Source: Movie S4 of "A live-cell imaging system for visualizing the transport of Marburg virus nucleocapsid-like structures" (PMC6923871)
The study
The authors express Marburg virus proteins from plasmids in Huh-7 human hepatoma cells, with no infectious virus, so that nucleocapsid-like structures can be filmed outside a BSL-4 laboratory. They track the fluorescent signals and test what drugs acting on the cytoskeleton do to them.

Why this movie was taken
It is one of a set of drug-treatment movies (solvent control, nocodazole, cytochalasin D). Cells were transfected with plasmids for NP, L, VP35, VP24, VP40, GP, a Marburg minigenome, T7 polymerase and VP30-GFP. At 15 h after transfection they received 0.3 µM cytochalasin D, an actin-depolymerising drug, and were filmed 3 h later. Single panel, shown in grey: the signal is VP30-GFP, which labels nucleocapsid-like structures but can also give signal outside them. One image every 2 s for 90 s (45 frames). No clock is printed. Scale bar 10 µm.

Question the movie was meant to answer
In cells treated with cytochalasin D, do the VP30-GFP signals move, and if so how far, how fast and in what manner?

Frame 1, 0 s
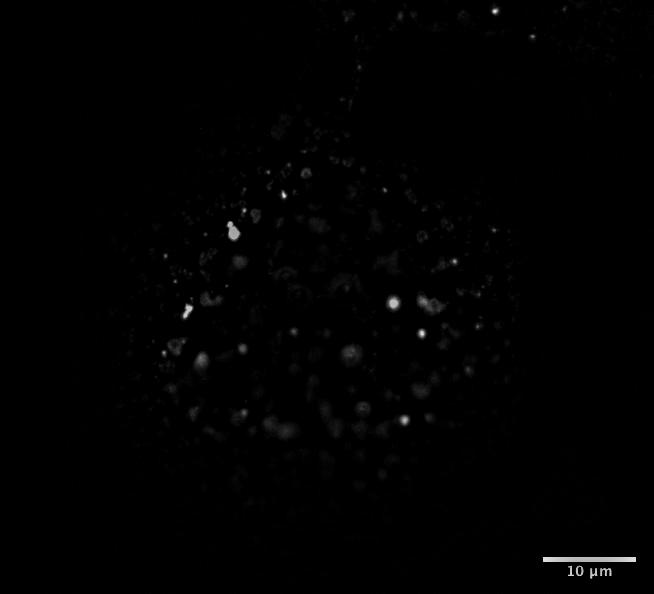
This Huh-7 cell is making Marburg virus nucleocapsid components from plasmids. NP coats the minigenome RNA into a helix, VP35, VP24, L and VP30 associate with it, and VP30-GFP reports where VP30 accumulates. In infected cells, nucleocapsids form in cytoplasmic inclusion bodies. They then travel as rods just under a micrometre long toward the plasma membrane, where VP40 drives budding. Other work shows that this long-range travel depends on actin polymerisation, with actin tails seen behind the particles, and reaches a few hundred nanometres per second. Cytochalasin D caps the growing barbed ends of filaments, so the experiment asks what motion remains without that push.

After 3 h in the drug, the cell still holds many separate VP30-GFP accumulations. Small puncta, about half a micrometre across, are scattered mainly toward the cell's margins, while rounder bodies of 1–2 µm, some dim and some ring-like, lie deeper inside. The small puncta are the best candidates for nucleocapsid-like structures. The larger bodies are probably inclusions, or VP30-GFP held in or around other compartments; the marker alone cannot separate these. Few signals look clearly rod-shaped, and the brightest irregular ones may be clusters. Assembly has evidently produced discrete accumulations, but one frame cannot show whether they move.

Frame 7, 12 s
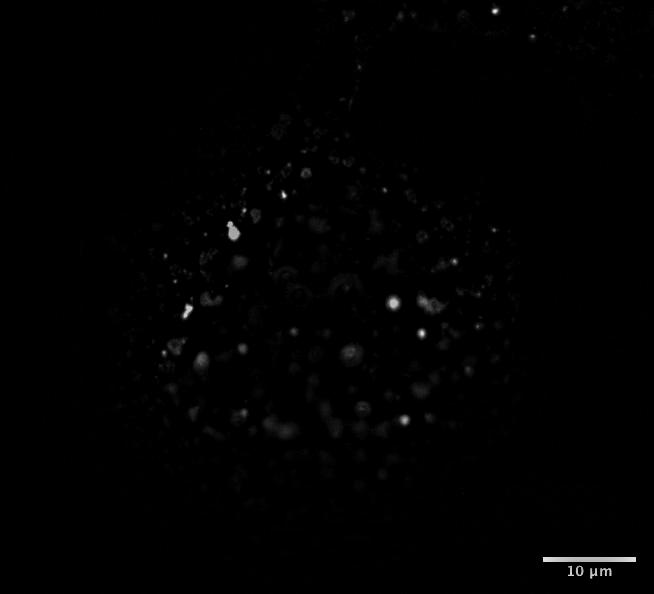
The VP30-GFP accumulations stay essentially in place over these 12 s. The small puncta near the cell margins, the irregular bright clusters and the rounder bodies deeper inside all keep their positions to within about 0.1–0.2 µm, and none visibly splits, fuses or leaves. At the 200 nm/s or so reported for actin-driven nucleocapsids, a particle would have covered more than 2 µm. The stillness is therefore what would be expected if capping barbed ends stops the polymerisation that pushes these structures.

The puncta also barely jiggle, so they are probably caged by crowded cytoplasm or held by remaining filaments, membranes or the cell cortex. Cytochalasin D leaves microtubules without a direct block, yet no visible accumulation makes a motor-like run. Twelve seconds is short, and some signals may not be transport-competent nucleocapsids at all, so attributing the arrest to the drug needs the solvent control. Faint changes in the dim deeper bodies are no larger than frame-to-frame flicker.

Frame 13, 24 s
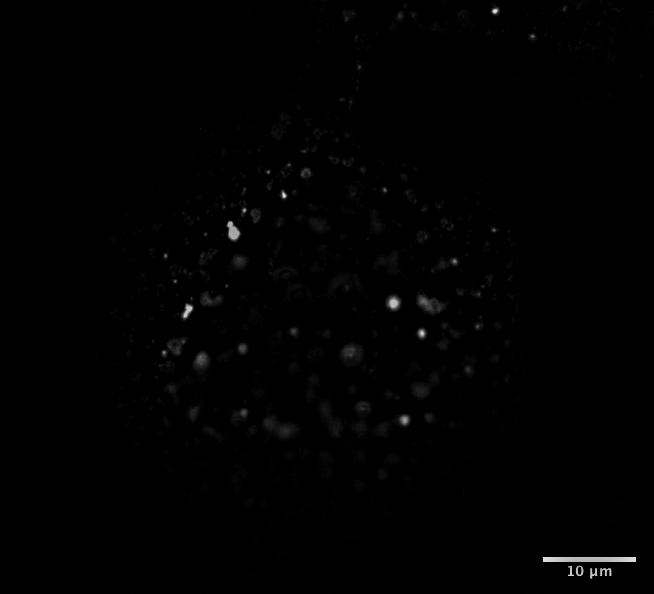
The VP30-GFP accumulations remain held in place through 24 s, with no directed run and no lasting exchange between the deeper bodies and the peripheral puncta. At about 200 nm/s, an actin-propelled nucleocapsid would have travelled nearly 5 µm since the start, yet the identifiable puncta stay within roughly 0.2 µm of where they began, and none makes an out-and-back excursion in this interval.

This now says something about passive motion too. Even slow diffusion, at around 0.01 µm²/s, would carry a free particle about a micrometre in 24 s, so these structures are probably tethered or caged rather than merely unpropelled. Cytochalasin D may also have weakened the actomyosin forces that stir cytoplasm, but this movie cannot test that. Large clusters and inclusions might be nearly still without the drug, so the small puncta remain the more informative population.

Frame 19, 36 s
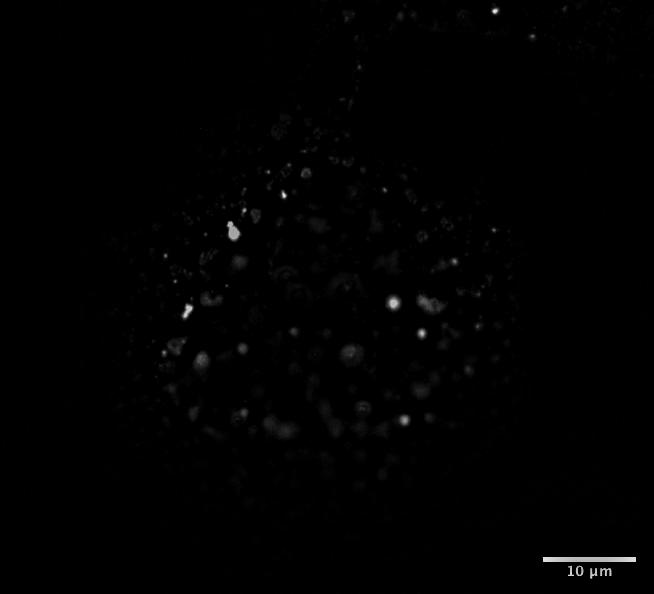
The VP30-GFP accumulations are still arrested at 36 s, with no late starter among the small puncta near the margins and no body entering or leaving the deeper group. The typical punctum never strays more than about 0.03 µm, and its mean square displacement is hardly larger over 20 s than over 2 s. Even slow free diffusion would keep growing with time, so this is confinement, by tethering or very tight caging, rather than sluggish wandering.

The two-lobed cluster near one margin keeps its neck. Ebola virus inclusions behave as liquids and can fuse (PMC10288931), so touching droplets of a fluid inclusion might have begun to round up; these lobes are more likely stiff, very viscous or separated by membrane, although 36 s is too short to decide. One ring-like body deep in the cell does change, its bright rim losing about a quarter of its signal without any displacement. That suits an accumulation slipping out of focus better than a vesicle or hollow shell, so rings are weak evidence for either.

The absence of movement in every class of signal, not just in candidate nucleocapsids, leaves open a generally quiet cell as well as a specific loss of actin-driven transport.

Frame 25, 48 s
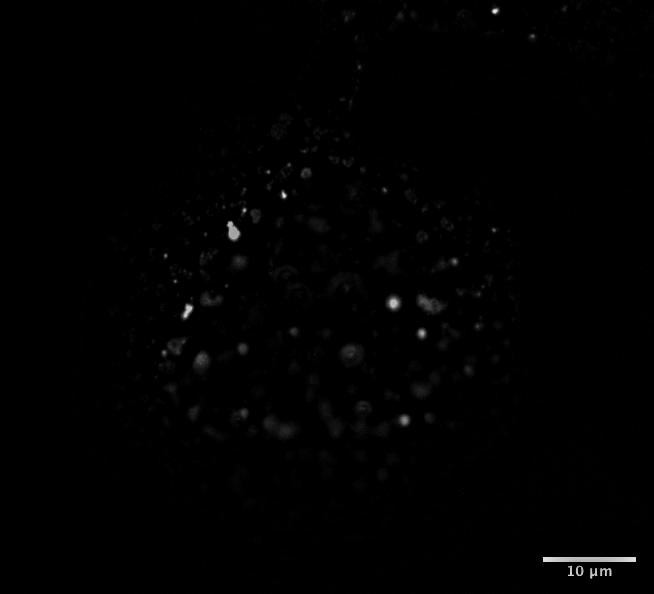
The VP30-GFP accumulations stay arrested through 48 s: the small marginal puncta, the two-lobed cluster and the deeper bodies all hold their places, and no identifiable particle leaves an inclusion. A nucleocapsid driven at 200 nm/s would shift about 0.4 µm between successive images, so a sustained run by one of the brighter puncta is unlikely to have slipped between frames.

Their brightness is not steady, however. Since the start, nearly a third of about 60 traceable accumulations have lost more than a fifth of their peak signal, including some of the brightest deeper ones, while a few near the margin beyond the two-lobed cluster have brightened by 15% or more. The change is smooth and in place. Bleaching alone could not brighten some while dimming others, so the cell is probably shifting slightly relative to the focal plane. The restraint is therefore established sideways but not independently in depth, and net exchange of VP30-GFP with a soluble pool cannot be read from these intensities.

Very faint single nucleocapsids could still move undetected.

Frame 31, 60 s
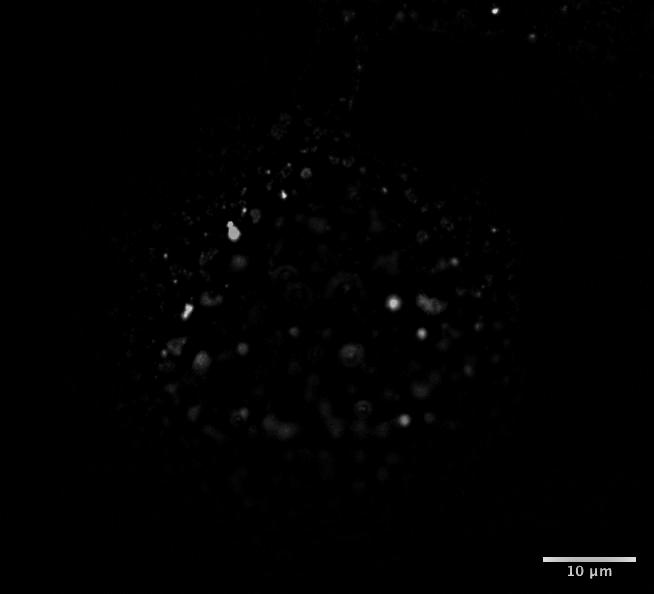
The VP30-GFP accumulations are still arrested at 60 s, and no new behaviour appears in their positions: the small marginal puncta, the two-lobed cluster and the deeper bodies all keep their places. The full minute does tighten one limit. Nucleocapsids could in principle rest for long periods between runs, so a short quiet spell might be chance. With about 60 traceable accumulations and no run among them, starts must be rarer than about one per 1,200 particle-seconds, if all of them are able to move. That condition matters: in a related Ebola virus plasmid system without drug, only about 7% of nucleocapsid-like structures made long-distance runs in 2 min, and many did not move (PMC7407605). Sustained loss of actin-driven propulsion fits the silence best, but the bright puncta alone might have yielded only a few runs.

The puncta that trace the cell's outline and the thin line of signal leading away from it also hold position. The cell edge is therefore probably not retracting measurably, and any shape change caused by cytochalasin D has either happened already or is too slow to see here. The slow, in-place dimming of deeper bodies continues. With so little motion of any kind, a generally inactive cell remains an alternative.

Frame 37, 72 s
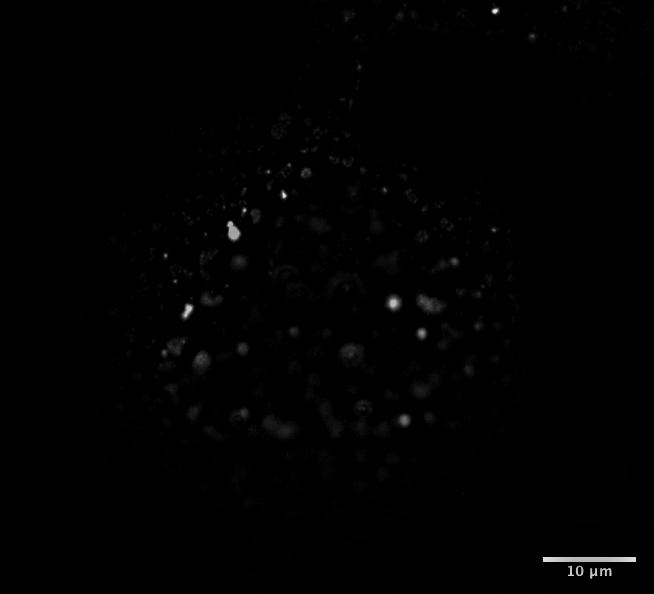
The VP30-GFP accumulations remain arrested through 72 s. The small marginal puncta, the two-lobed cluster and the deeper bodies hold their positions, and no punctum makes a directed run. Many deeper bodies have gone on dimming and softening smoothly, too steadily for flicker, and one ring has developed a central dot. These changes happen in place and are probably slow loss of focus with some bleaching, so the ring shape says little about what the body is.

The longer stillness bears most on what else these bodies could be. Endosomes or lysosomes carrying VP30-GFP would be expected to make some motor-driven runs on microtubules, which cytochalasin D does not directly disrupt, although early endosomes in other cells spend most of their time confined (PMC10939199). Nor does losing actin explain tight confinement by itself: in cells infected with vesicular stomatitis virus, depolymerising actin with latrunculin A made inclusion bodies more mobile, not less (PMC10939199). Firm anchoring, or a cell that is generally unhealthy after expressing so many viral proteins and spending 3 h in the drug, would account for it better. The movie has no independent marker of ongoing traffic, so it shows arrest of the labelled structures but cannot show that actin-driven transport alone has been lost.

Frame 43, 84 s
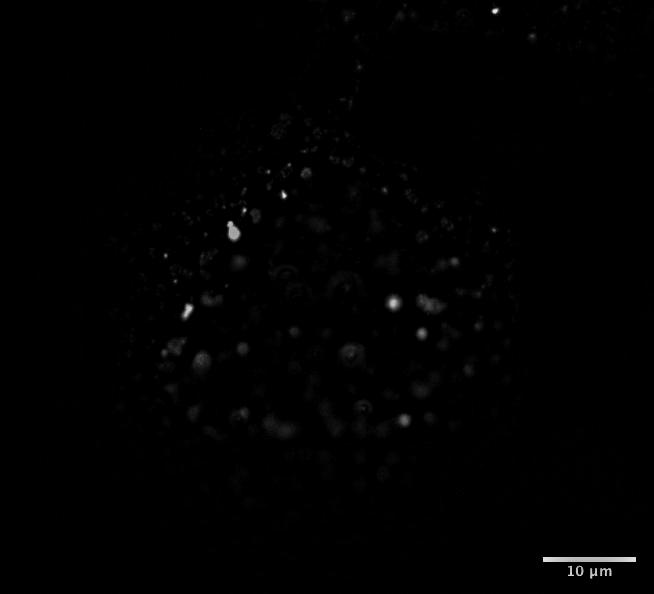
The VP30-GFP accumulations stay arrested to 84 s: the marginal puncta, the two-lobed cluster and the deeper bodies keep their places. An actin-propelled nucleocapsid at 200 nm/s could by now have covered about 17 µm, roughly two-fifths of this cell's width, so these accumulations are making no measurable progress toward budding sites.

About half of the traceable accumulations have now lost more than a fifth of their peak signal, and the strongest dimmers have also broadened, while a few near one margin are brighter than at the start. Close neighbours deep in the cell blur into each other, yet their centres keep the same separation, so they are not coalescing. Accumulations at different depths passing slowly through focus would do all of this, and it would also give the faint arcs and rings with a central dot.

For this cell, then, the visible signals show neither directed runs nor appreciable diffusion. Loss of barbed-end growth is the likeliest reason for the missing runs, but the near absence of jiggling requires something more, probably tethering, caging or a generally inactive cell.

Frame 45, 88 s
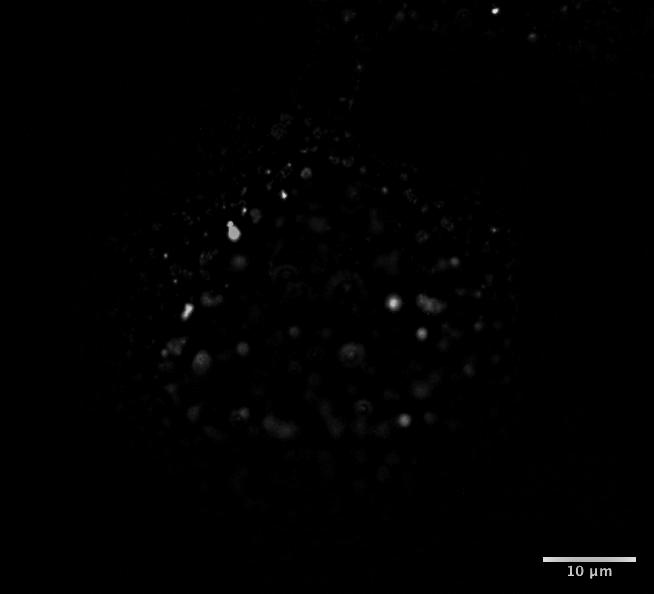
The VP30-GFP accumulations stay arrested to 88 s, with the marginal puncta, two-lobed cluster and deeper bodies unmoved while many continue their slow dimming in place. For this cell, the answer is no measurable transport: the traceable puncta show neither directed runs nor free diffusion.

Cells filmed alongside without the drug show that these structures can travel. In the solvent-treated cells, dozens of VP30-GFP puncta run several micrometres at about 0.1 µm/s, and runs persist in nocodazole, so microtubules are not required. Later work on the same system likewise found runs over 5 µm drastically reduced by 0.3 µM cytochalasin D (PMC12607913). Lost barbed-end growth is therefore the likeliest cause of the missing runs.

It does not explain everything. In solvent and in nocodazole, even bodies that do not run wander visibly, and the typical mean square displacement over 30 s is tens of times larger than here. Fibroblasts at 100 nM cytochalasin D keep some actin bundles (PMC5299216), so a residual mesh or membrane attachment could hold these accumulations, though no actin marker tests this. A poorly active cell remains possible.

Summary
This Huh-7 cell makes Marburg nucleocapsid proteins and a minigenome from plasmids, and VP30-GFP marks where VP30 accumulates. In other work, assembled nucleocapsids leave inclusions and travel to the plasma membrane by actin polymerisation, at roughly 200 nm/s. Cytochalasin D caps filament barbed ends and should remove that push.

At 0 s the cell already held small puncta toward its margins and larger, dimmer bodies deeper inside. From 0 to 88 s these kept their places, with no directed run, free diffusion or visible exit from a larger body. Tethering, caging in residual actin, or a generally inactive cell could explain such tight restraint.

The accumulations did change in brightness. By 88 s about half of the 60 or so traceable ones had lost more than a fifth of their peak signal, the strongest dimmers had broadened, and one ring had gained a central dot, while a few puncta near one margin had brightened. Slow focal drift with some bleaching explains this best, so the ring shapes are weak evidence about structure and restraint in depth is not independently shown.

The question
In this treated cell the VP30-GFP signals do not measurably travel. The typical punctum never strays more than about 0.05 µm in 88 s and almost none exceeds 0.2 µm, so net drift is at most about 2 nm/s, against nearly 18 µm expected from uninterrupted travel at 200 nm/s. Mean square displacement barely grows between 2 and 30 s, so their manner of motion is confinement, without runs.

The companion movies show what is missing. Solvent-treated cells, and cells in nocodazole, contain dozens of puncta that run several micrometres at about 0.1 µm/s, and later work on this system also found long runs drastically reduced by cytochalasin D (PMC12607913). Blocked actin growth is therefore the likeliest cause of the missing runs. The movie answers the question clearly for this cell, but it is one cell; some signals may not be nucleocapsids, and very faint single particles could be missed.

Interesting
1. Non-running bodies are far stiller than in the companion cells: their typical mean square displacement over 30 s is about 0.0004 µm², against 0.02–0.03 µm² in solvent or nocodazole. Losing actin alone need not do this, since latrunculin A made vesicular stomatitis virus inclusion bodies more mobile (PMC10939199). Confidence is high that the restraint is general, low on its cause. Inert tracer particles, a lysosome marker and an actin label in the same cell, followed by drug washout, would separate a stiff or inactive cytoplasm from lost propulsion.

2. Some marginal puncta, and those along the thin line leading away from the cell, may be still because they are docked at membrane, or lie in budded particles attached outside. This is a guess, with low to moderate confidence. A membrane dye, surface staining for GP without permeabilisation and correlative electron microscopy would place them, and omitting VP40 would test dependence on budding.

3. The companion cells hold large inclusions beside the nucleus, many micrometres long, but none is visible here. This cell may express less viral protein, have dispersed inclusions, or simply be focused at another level; confidence in any of these is low. A z-stack of this cell and matched cells filmed before and after adding the drug would tell them apart.

